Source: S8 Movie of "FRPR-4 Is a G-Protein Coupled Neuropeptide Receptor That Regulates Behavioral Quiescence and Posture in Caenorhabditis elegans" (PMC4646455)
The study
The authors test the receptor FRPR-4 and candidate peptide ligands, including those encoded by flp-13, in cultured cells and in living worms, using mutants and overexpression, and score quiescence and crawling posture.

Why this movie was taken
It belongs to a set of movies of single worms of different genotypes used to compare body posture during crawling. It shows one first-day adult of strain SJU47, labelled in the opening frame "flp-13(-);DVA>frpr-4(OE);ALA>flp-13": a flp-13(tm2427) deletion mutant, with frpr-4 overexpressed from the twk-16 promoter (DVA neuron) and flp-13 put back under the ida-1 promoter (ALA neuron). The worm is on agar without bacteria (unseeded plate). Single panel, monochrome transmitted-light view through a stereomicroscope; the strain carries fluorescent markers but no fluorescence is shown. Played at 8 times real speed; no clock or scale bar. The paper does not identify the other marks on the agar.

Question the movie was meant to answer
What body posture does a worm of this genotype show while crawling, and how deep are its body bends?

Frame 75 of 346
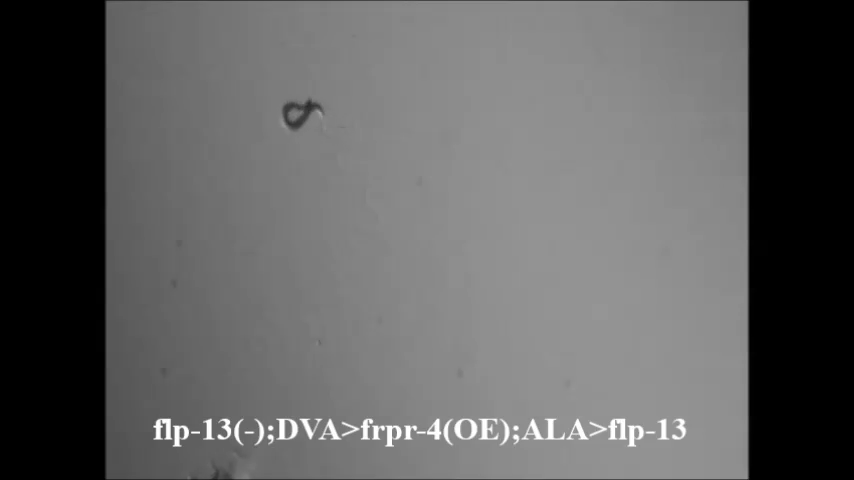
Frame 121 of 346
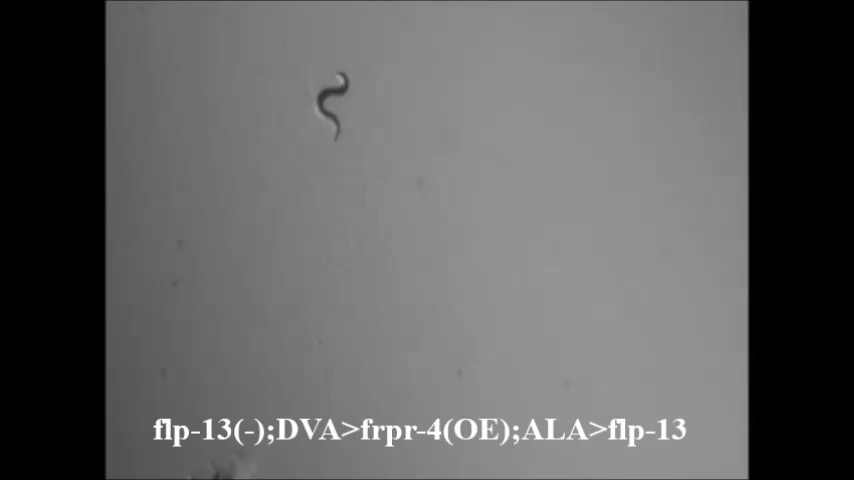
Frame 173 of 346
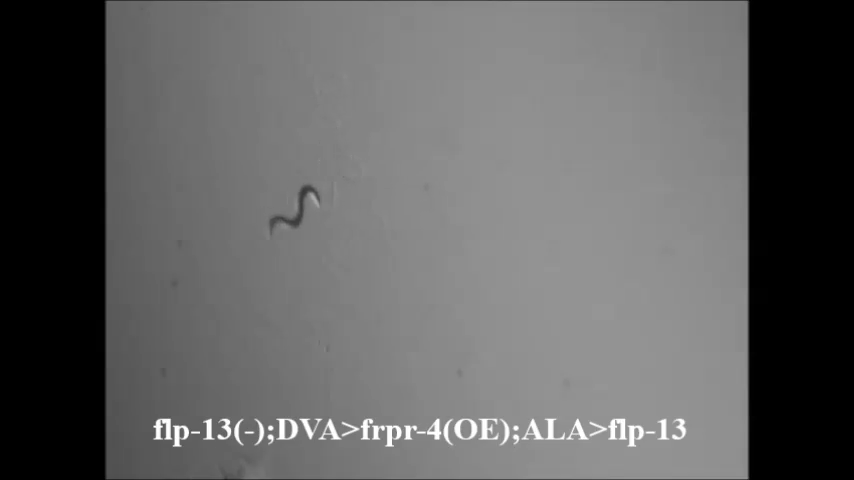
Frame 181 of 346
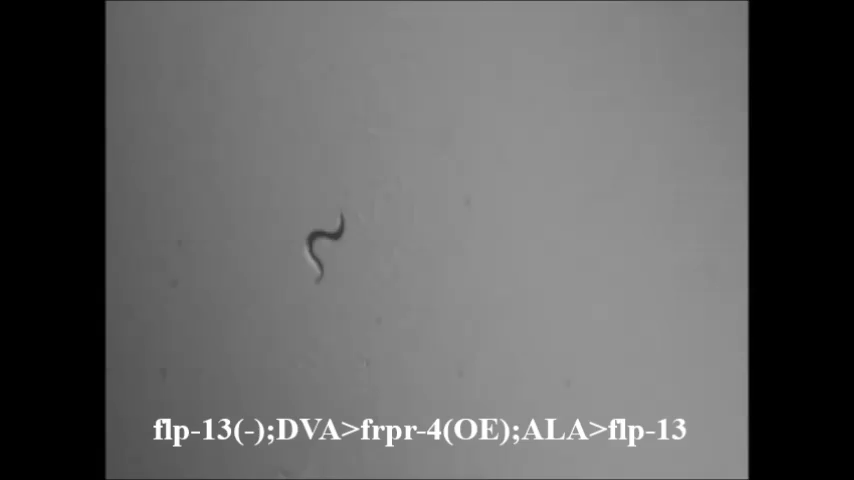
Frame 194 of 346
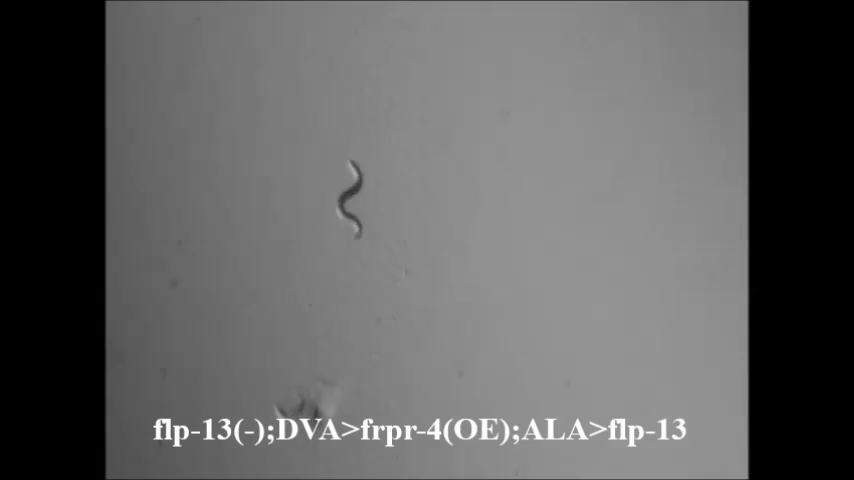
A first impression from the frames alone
Loops recur at near whole multiples of one bending period, so closing a loop does not seem to lengthen the cycle. Approximate loop centres from the frames and notes are 75, 95, 112, 146, 220, 238, 276 and 311. The gaps are about one, one, two, four, one, two and two units of 17-20 frames. This predicts open favoured-side bends near 164, 182, 201, 257 and 293, in fair agreement with the open bends described around these times. Back-to-back looped cycles (75-112, 220-238) take about as long as the cycles with open bends between 146 and 220. The summary suggested that contraction is held longer or the side switch delayed. Similar cycle length instead favours a larger bend at unchanged rhythm, unless the opposite half-cycle shortens to compensate. It also argues against an inserted omega manoeuvre. That would point to a DVA effect on bend gain more than on timing.

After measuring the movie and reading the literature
Looping head bends last longer, not equally long
In this one worm, head bends deep enough to touch the body came at the usual point of the crawling rhythm but mostly lasted longer than open bends, so the idea that looping leaves the rhythm unchanged does not hold.

What could not be tested comes first. There is one animal per genotype, no time calibration and no perturbation, so nothing here assigns timing or gain to the DVA neuron, and slow changes in crawling speed cannot be fully separated from bend depth. 

A crawling worm bends its head to one side, then the other, and passes each bend back along the body. This animal, with frpr-4 overexpressed from a DVA promoter and flp-13 restored in ALA, sometimes bends until the head crosses its own body. The first reader proposed that loops arrive at near whole multiples of one period, so looping deepens a bend without slowing the rhythm. 

I fitted a centreline to frames 44-346, through the crossings, and checked the overlays. All 8 loops are the same-handed head bend, at its normal place in an unbroken head-to-tail wave with no preceding reversal. That part stands. 

The timing claim does not. Five cycles, not four, separate the loops at 144 and 217, with open bends at 159, 173, 187 and 203. In the head, looped half-cycles average 10.0 frames and open ones 7.2; 8 of 8 looped and 2 of 9 open last 9.1 frames or more. The opposite half does not shorten detectably, and the whole cycle averages 18.2 against 14.8 frames. The reader's own refuting result, longer looped half-cycles within longer cycles, is met. 

Several results limit the corrected reading. Two of 9 open cycles are as long as looped ones, so touching the body is not required, and later in the movie the groups overlap. In 1 of 8 loops (head) or 2 of 8 (further back) the favoured half is no longer than its neighbours. Head bending speed is also higher in loops, so gain contributes. A phantom with equal half-cycles, covering 4 loops, showed almost no bias at s=0.2-0.5, shortening of loops in the head, but lengthening of about 1.5 frames at mid-body, which I therefore discount. 

Deeper bends last longer in wild type too (n=47 half-cycles); S6 leans that way (n=21, its 2 loops being the longest half-cycles, in a slowing worm); S7 shows it on one side only. S4 and S5 were not measured. The relation looks ordinary. It is compatible with threshold-switch models (PMC8560089) and with loops as the deep end of undulation or a pulse on the body wave (PMC3391229; PMC5030097), none tested here. 

The source paper measures mean bend angle only (Fig 5; Fig 3). The lead as stated is refuted; what remains is a small description of one worm.

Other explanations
1) Fixed rhythm, larger gain (first reader). For: loops at the usual phase; head entry rate higher. Against: five cycles, not four, between 144 and 217; whole cycle about 23% longer. About 0.05.
2) Slow state change: the worm crawls slower in loop-rich stretches. For: open cycles near 251-254 and 287-290 are also 17-18.5 frames; late looped and open cycles overlap. Against: the favoured/opposite ratio within the cycle also rises, and half-cycle length has little monotonic trend (rho 0.07-0.13). Not separable with one worm; about 0.2 as the main cause.
3) Drag or obstruction from crossing its own body. For: all 8 looped halves are long. Against: relation is graded and includes open bends. About 0.05; not directly tested.
4) Inserted omega or delta manoeuvre. For: self-crossing; published coils are a curvature pulse on a continuing body wave (PMC5030097). Against: no reversal before any of the 8 loops, wave unbroken. A pulse on the wave is not excluded. About 0.05-0.1.
5) Tracking artefact. For: at s=0.35-0.65 the phantom lengthens loops by about 1.5 frames, and isolated head errors reach 3.7 frames. Against: negligible bias at s=0.2-0.5, opposite-sign bias in the head, and the five-cycle count rests on open bends that can be seen by eye. About 0.05.

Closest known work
Nearest: PMC8560089 (opened, passages read): relaxation-oscillator model in which head bending switches side at a proprioceptive threshold; cites DVA/TRP-4 as regulating bend amplitude. Same: links bend to switching time. Differs: not looped bends, not frpr-4. 
PMC5030097 (opened, passages read): coiled shapes are body wave plus a head-curvature pulse, and the wave progresses through the turn. Same: loops on a continuing wave. Differs: wild-type escape and foraging turns; no looped-vs-open cycle duration in the passages read. 
PMC3391229 (opened, passages read): trails and loop turns described as harmonic curvature with abrupt changes in amplitude and wavevector. Same: loops belong to the family of ordinary undulations. Differs: spatial, not timing in this genotype. 
Not opened (abstracts only): PMC4148232, PMC8626090, PMC4880447, PMC6010301, PMC4854516. 
What is left as new: only the looped-vs-open durations for one worm of this genotype, a small descriptive addition.

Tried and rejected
Threshold tracking lost the worm when it left the field or the debris took over; restarted at frame 44. Forward model tracking flipped at crossings; fixed with anchors and multi-hypothesis fits. A fully synthetic control failed: the tracker missed half-cycles on a worm that overlapped itself heavily; replaced by the phantom from real shapes, which exposed lengthening of loops at s=0.35-0.65, so that position was dropped as independent support. S4 tracking through coils unreliable, not used. Head-to-mid-body lag only marginally longer for loops (p=0.046), not relied on. Further back than the head, bending rates do not differ between looped and open bends. Wild-type frames after 215 excluded (reversal and turn). My earlier wording that the opposite bend is unaffected by depth was too strong and is withdrawn.

